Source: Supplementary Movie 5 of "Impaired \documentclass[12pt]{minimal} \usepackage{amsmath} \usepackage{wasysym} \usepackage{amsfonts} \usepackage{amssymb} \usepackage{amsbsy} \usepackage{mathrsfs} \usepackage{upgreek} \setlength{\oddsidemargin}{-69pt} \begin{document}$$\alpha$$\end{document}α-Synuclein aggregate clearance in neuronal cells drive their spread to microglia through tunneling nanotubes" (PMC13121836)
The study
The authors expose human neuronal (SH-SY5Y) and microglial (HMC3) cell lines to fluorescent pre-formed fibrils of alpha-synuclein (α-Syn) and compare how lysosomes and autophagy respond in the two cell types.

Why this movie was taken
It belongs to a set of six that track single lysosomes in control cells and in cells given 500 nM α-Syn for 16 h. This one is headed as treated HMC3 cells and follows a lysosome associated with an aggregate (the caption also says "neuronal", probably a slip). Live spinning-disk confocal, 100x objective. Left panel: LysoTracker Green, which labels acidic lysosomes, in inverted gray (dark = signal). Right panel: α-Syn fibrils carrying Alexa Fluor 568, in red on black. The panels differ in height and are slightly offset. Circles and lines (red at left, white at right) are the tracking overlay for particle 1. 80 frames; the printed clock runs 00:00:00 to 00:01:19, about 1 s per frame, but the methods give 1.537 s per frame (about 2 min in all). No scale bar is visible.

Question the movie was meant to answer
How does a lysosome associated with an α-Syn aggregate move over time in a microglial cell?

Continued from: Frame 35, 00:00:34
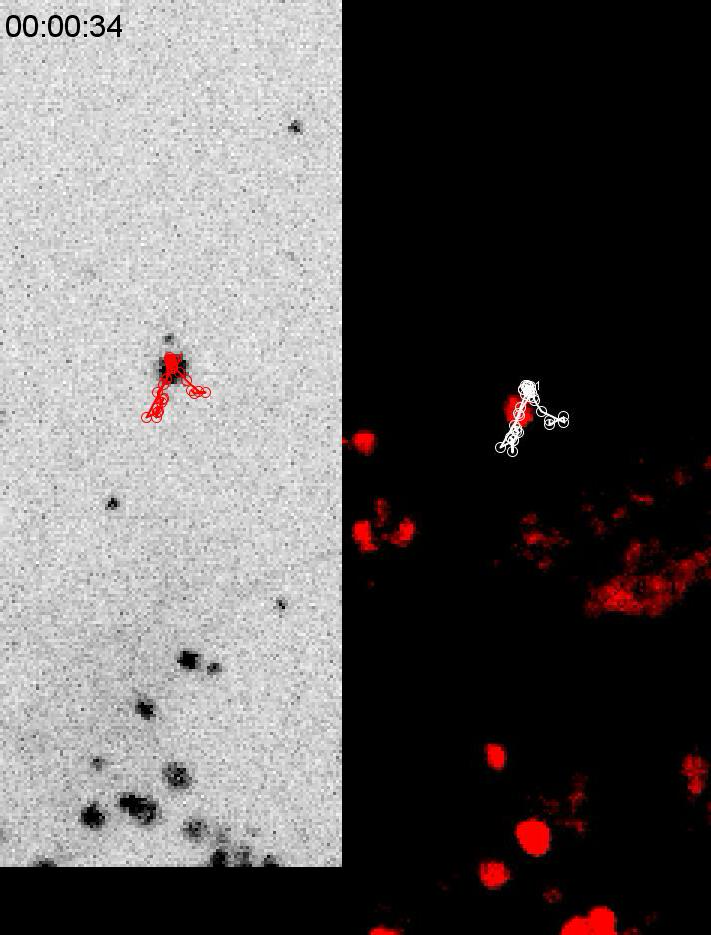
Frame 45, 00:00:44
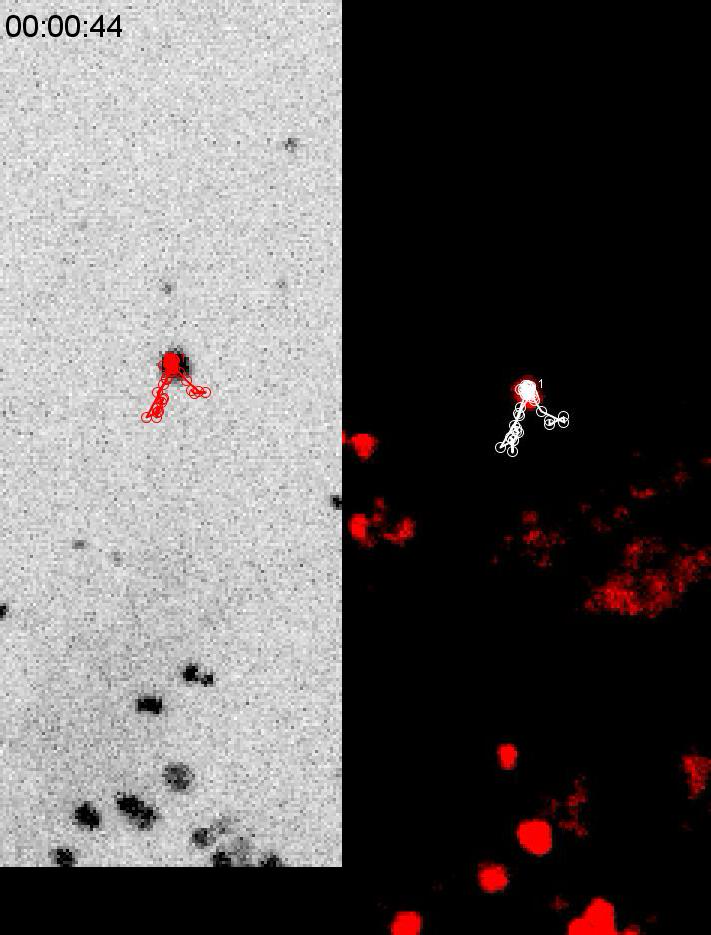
Lysosome 1 returns to a pause at its earlier stopping site. It only jitters there for the whole interval, still acidic, while its α-Syn catches up and stays closely associated, shifting slightly. A second stop in the same place favours a local tether or track junction over random loss of motor engagement, though two stops are weak evidence. The small vesicle just beyond it stays close until the end, then probably departs outward as a separate body, so docking without full fusion is plausible.

The α-Syn-bearing lysosome that had been creeping outward nearly stops. A small acidic vesicle wanders near it, then approaches and is no longer separate as the lysosome becomes elongated: probably docking, possibly early fusion, which could deliver hydrolases or membrane.

The lone lysosome makes a larger outward excursion of about two diameters, returns, and abuts its small neighbour; both remain distinct. At the group's lower edge, another loaded lysosome shifts sideways with its deposit, so α-Syn-bearing lysosomes again differ in mobility.

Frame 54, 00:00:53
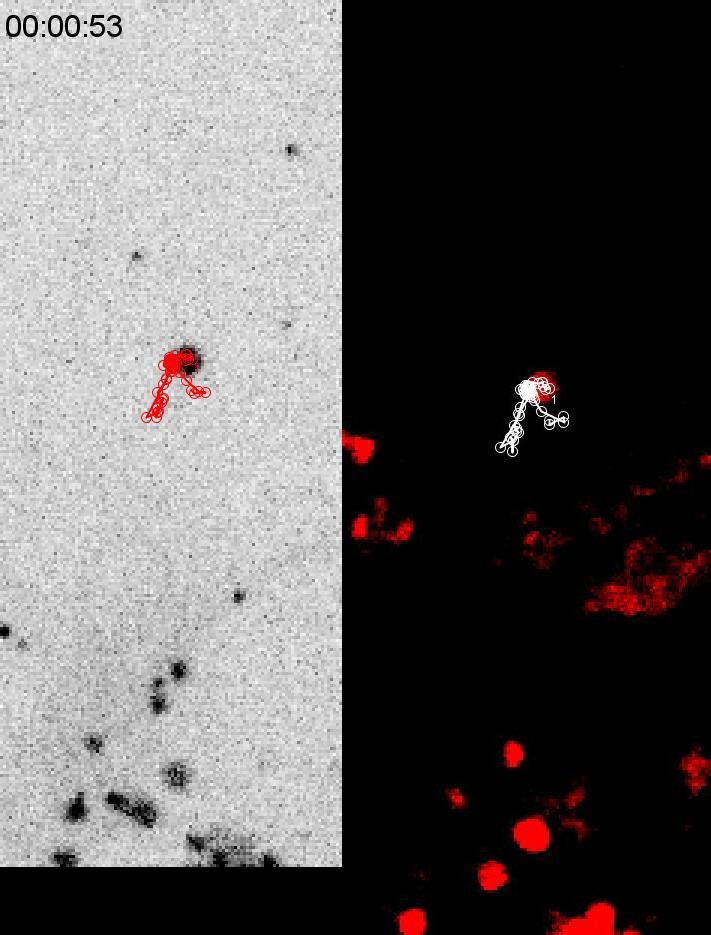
Lysosome 1 leaves its pause without making a true run. It edges outward, then sideways, ending about half a diameter from its stopping site. Its α-Syn stays close to it throughout. Such slow motion fits a loosened tether or weak, opposed motors; it does not show directed transport.

Near the group, the elongated α-Syn-bearing lysosome resolves again into a larger and a smaller body that stay close together. This supports docking and argues against the early fusion I suggested, though brief content exchange remains possible. The small neighbour of the lone lysosome leaves it, and probably becomes the vesicle that soon runs several diameters outward.

Another acidic body appears within the group, with a dim α-Syn deposit a frame later, and creeps about one diameter; it probably entered focus or arrived quickly. Beside it, the dark α-Syn-free lysosome that came to abut a loaded one at 00:16 is still against it. It now edges away, so the pair lengthens and a paler waist opens between them, while the α-Syn stays with the larger body. That is what two docked lysosomes under a pull would do: after more than half a minute of contact they have not merged, and they have not yet separated.

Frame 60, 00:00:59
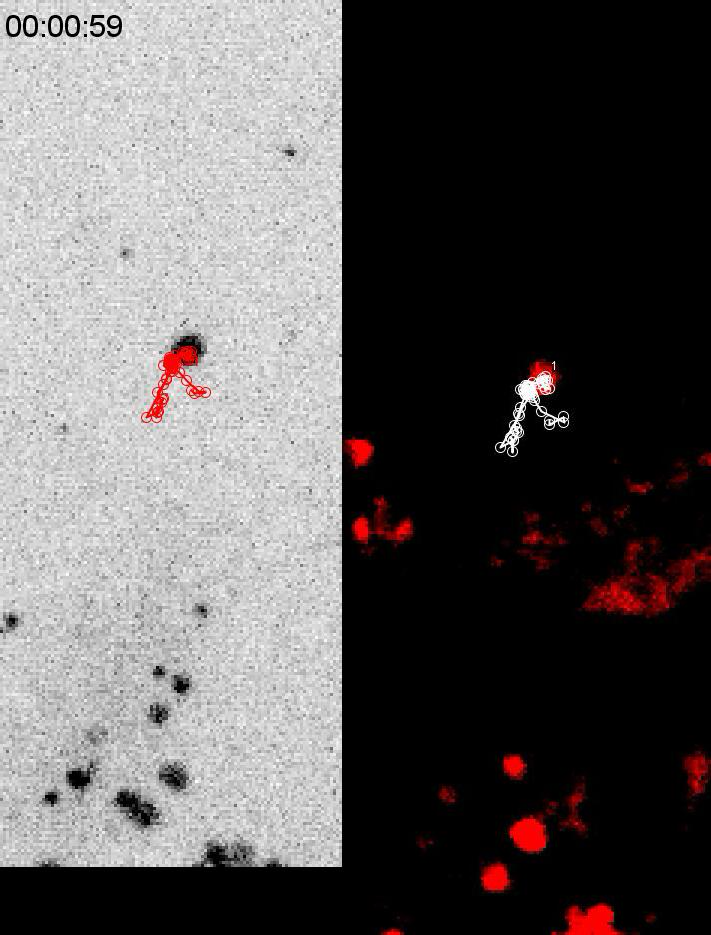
Lysosome 1 resumes a slow outward advance. It covers nearly half its diameter, mostly at the start, then jitters; its α-Syn follows and stays associated. This net shift is too small to distinguish weak motor pulling from a loosened tether.

Two docked pairs behave differently. The small body that had docked on the α-Syn-bearing lysosome nearer lysosome 1 comes away, passes close to the lone lysosome without joining it, and ends about two diameters from its former partner. That contact was therefore transient. The lengthened pair in the group closes up again instead: the α-Syn-free lysosome returns against its loaded partner while the deposit barely moves, so their attachment has survived a pull. A tether between the two membranes, or a narrow fusion neck, would explain this.

A small acidic vesicle between lysosome 1 and the group probably runs several diameters outward, pauses, then returns in one large step. That reversal fits motor switching, although its identity across the jump is uncertain. Nearby, a dark lysosome with at most dim α-Syn moves over half a diameter outward and shows a short projection, possibly a tubule or attached vesicle. LysoTracker and α-Syn both fade in one neighbouring body, so defocus is likelier than lost acidity.

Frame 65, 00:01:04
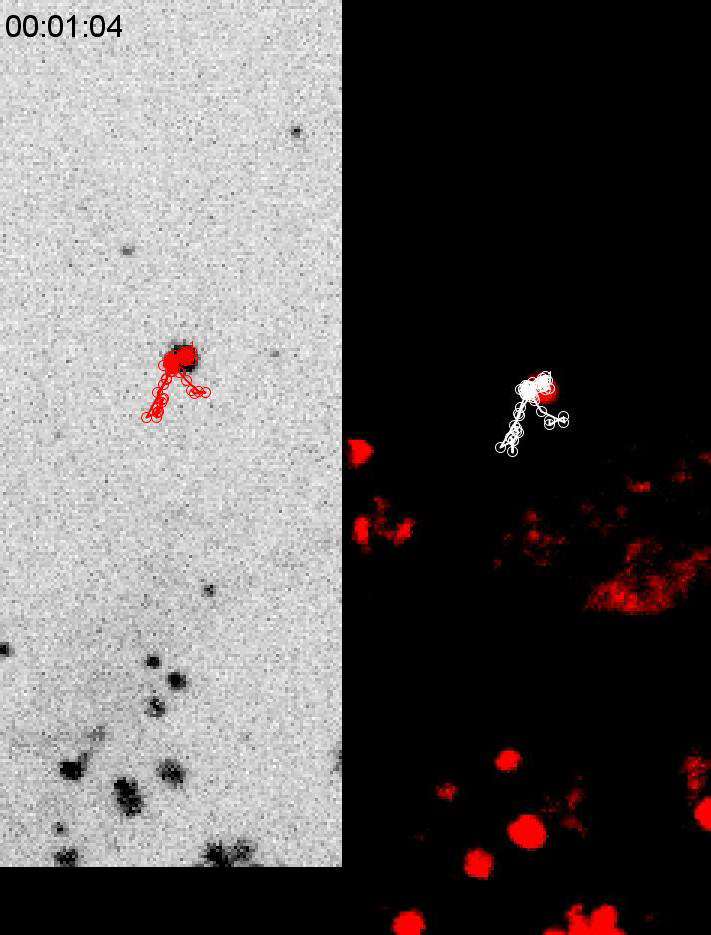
Lysosome 1 gives up its slow outward gain: it slips about a third of its diameter back toward the group, mostly early, then only jitters. Its α-Syn moves the same way and stays closely associated. With no sustained run, a relaxing tether or balanced motors fit better than renewed dynein transport.

Elsewhere, loaded lysosomes are on the move. The one at the group's lower edge, which had slipped almost out of view, returns with its bright α-Syn deposit and then slows; another arrives at the side of the field, acidic body and deposit together. Two small vesicles without clear α-Syn, one between lysosome 1 and the group and one farther out, creep steadily outward.

The dark lysosome keeps its projection, which now reaches toward a dim neighbour, favouring a tubule, though aligned vesicles could look similar. The docked pair shows its two lobes clearly again and pivots by roughly 30 degrees; the α-Syn deposit shifts with the larger lobe and does not spread into the α-Syn-free one. The two lysosomes therefore turn as a unit, as linked organelles would, without visible mixing of fibrils.

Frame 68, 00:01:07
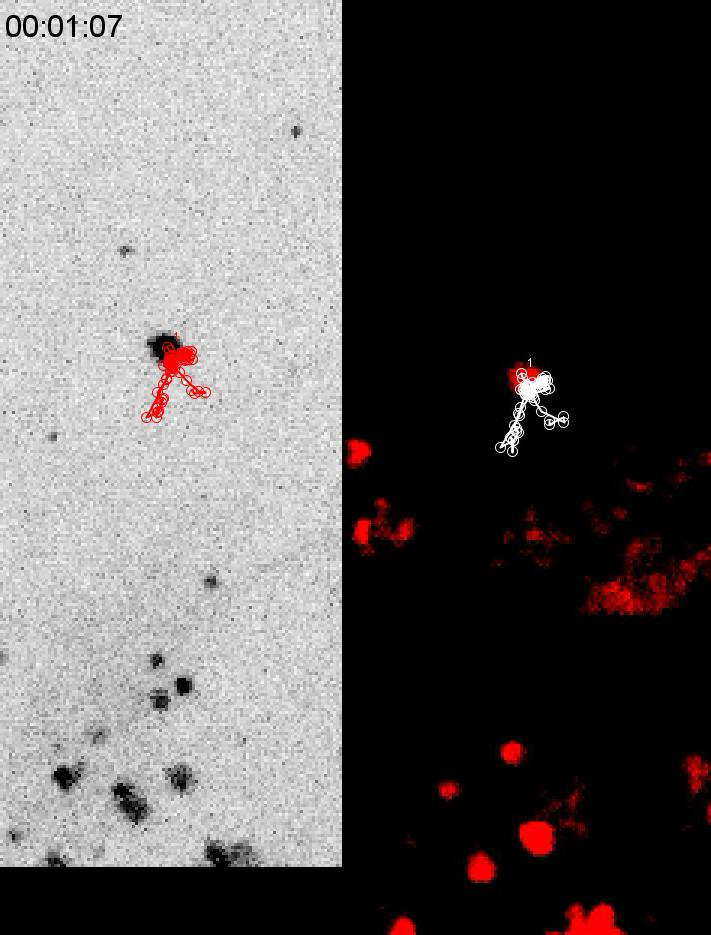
Lysosome 1 breaks out of its jittering pause. It barely moves at first, then shifts sideways and slightly outward by about two-thirds of its diameter, mostly in one step, and slows again. The shift brings it back beside the site where it paused twice before, and slightly outward of it. A motor engaging briefly, or a tether recoiling, would explain so abrupt a shift. It is too short to call a run. The lysosome stays acidic and its α-Syn follows, closely aligned with it by the end.

The loaded lysosome that had arrived at the side of the field leaves again, as does most of its deposit, and the one at the lower edge slips partly out of view with its α-Syn, so loaded lysosomes keep moving. Near it, a small acidic vesicle without visible α-Syn runs sideways in three similar steps, probably along a microtubule. The dark lysosome's projection shortens, opening a gap to its dim neighbour; a retracting tubule or separating vesicles would both fit. The two-lobed pair stays two-lobed, consistent with continued docking.

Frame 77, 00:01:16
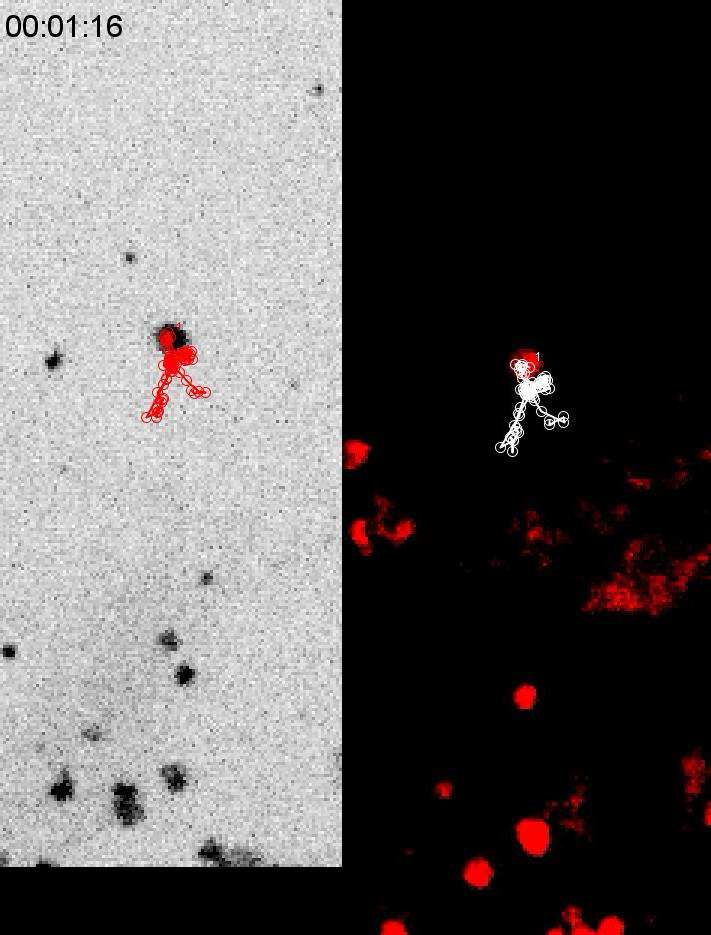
Lysosome 1 resumes a slow outward creep, with a final sideways shift, covering less than half its diameter overall. It stays acidic and its α-Syn moves with it. Weak or opposed motors, or a loosened tether, explain this better than a renewed run.

The loaded lysosome that ran out of the group at 00:26–00:29 and then lingered now runs again, much faster than lysosome 1: it advances outward by about three diameters in growing steps and passes the lone lysosome, which has no clear α-Syn, without fusing. Its deposit follows the same path. One α-Syn-bearing lysosome can thus stop for half a minute and restart, probably by kinesin if the group is perinuclear, so pausing is not the end of its transport and lysosome 1's slow phase is not a general effect of load.

The small body that had earlier docked on this loaded lysosome probably runs outward ahead of it, comes very close to a fainter vesicle, then separates and fades, so passing or brief docking fits. Another acidic body without visible α-Syn enters level with lysosome 1, slows sharply and creeps outward. The two-lobed pair pivots while its lobes stay together, consistent with continued docking.

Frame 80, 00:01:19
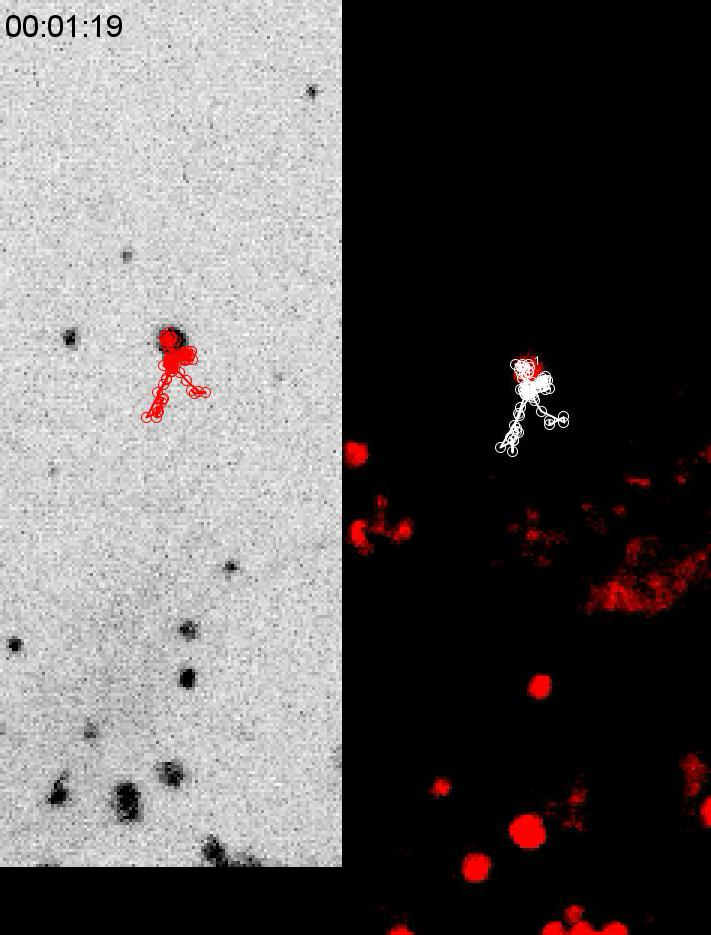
Lysosome 1 ends the movie paused. It shifts by about a tenth of its diameter, still holding LysoTracker, with α-Syn close by, so a tether or balanced motors again fit best. Across the movie its motion was intermittent: brief runs both ways, long pauses, and a net outward displacement of only about two diameters, within a territory about three diameters across. It kept both acidity and cargo throughout, which favours α-Syn inside or firmly attached.

Transport around it continues. The loaded lysosome that had restarted slows, then speeds up, travelling about one more diameter outward and sideways with its deposit. A small vesicle nearby steps the same way, perhaps along a parallel track, while the lone lysosome hardly moves, so this is not drift. The α-Syn-free body level with lysosome 1 turns its creep into a diagonal run of nearly two diameters. The two-lobed pair only wobbles and does not separate, so the contact made at 00:16 has lasted to the end.

α-Syn load therefore does not abolish transport here, but whether it slows it requires the control cells.

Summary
HMC3 microglia endocytose α-Syn fibrils and deliver them to acidic lysosomes for digestion. From other work, kinesins and dynein then move lysosomes along microtubules in both directions [PMC9452499]. Lysosome 1 follows a stop-and-go pattern. It ran about one diameter away from the lysosome group (00:03–00:05), slowed, and paused (00:09–00:21). It reversed toward the group (00:21–00:26), shuttled briefly, and ran back to its earlier stopping site (00:29–00:34). After a second pause there (to 00:44), it made only slow creeps and short steps, ending paused at 01:19. LysoTracker and α-Syn stayed with it throughout, so it remained acidic and its cargo was probably inside or firmly attached; the deposit's small lag during fast steps fits a delay of about half a frame between channels. Other α-Syn-bearing lysosomes ranged from nearly stationary to running. One ran out of the group (00:26–00:29), stalled, then ran about three diameters farther (01:07–01:16). Smaller vesicles moved in both directions, so the transport machinery was working. Motors, tethers and nucleus were not labelled, so the assignment to kinesin or dynein is inferred.

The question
The movie answers the question clearly for this one lysosome. It moves intermittently and bidirectionally: outward by 00:05, paused at 00:13, inward at 00:23, outward again by 00:34, then mostly confined. Its net displacement is about two diameters, much shorter than its path, and its α-Syn follows each run. Whether α-Syn changes this motion is not answered. In the paper's companion HMC3 movies, the tracked control lysosome ranged about four times as far, and the tracked aggregate-free lysosome in treated cells about twice as far, if magnification is equal. Both also paused and reversed, but one track per condition cannot separate an effect of load from chance; many tracks are needed. The other loaded lysosome's two runs (00:29 and 01:16) show that load does not abolish transport. In mouse cortical neurons, one α-Syn fibril type left lysosome transport parameters unchanged [PMC9118757]. Speeds stay uncertain because no scale bar is shown and the printed clock disagrees with the methods.

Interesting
First, some large α-Syn-bearing lysosomes in the group look paler and more mottled with LysoTracker than compact α-Syn-free neighbours (00:00, 01:19). Lysosome 1, also loaded, is as strongly labelled as the α-Syn-free ones, so load alone does not explain it. Fibrils might displace lumen or weaken acidification in some lysosomes; energy transfer to Alexa 568 or focus could mimic this. The difference is real in a few bodies, its cause uncertain. Ratiometric pH imaging with unlabelled fibrils would test it.

Second, lysosome 1 stopped twice at one site (00:09–00:21 and 00:34–00:44), to within about a fifth of its diameter, suggesting a microtubule junction or an ER contact; in other cells, ER tethering reduces endolysosome motility [PMC8316374]. Confidence is low, from one lysosome. Imaging microtubules and ER together, then perturbing tethers, would test it.

Third, lysosome contacts differed in lifetime. One small body docked on a loaded lysosome at 00:44 and left by 00:59, whereas an α-Syn-free lysosome that abutted a loaded one at 00:16 stayed against it to the end, through a brief pull apart (00:53) and a pivot, with α-Syn visible in one lobe only. From other work, transient kissing and full fusion both pass content between endosomes and lysosomes [PMC5026700]; prolonged docking could mean inefficient fusion or slow exchange. I am fairly sure of the contact, but not of exchange or impairment. Preloading lysosomes with two dextrans and measuring content mixing, with and without fibrils, would test this.

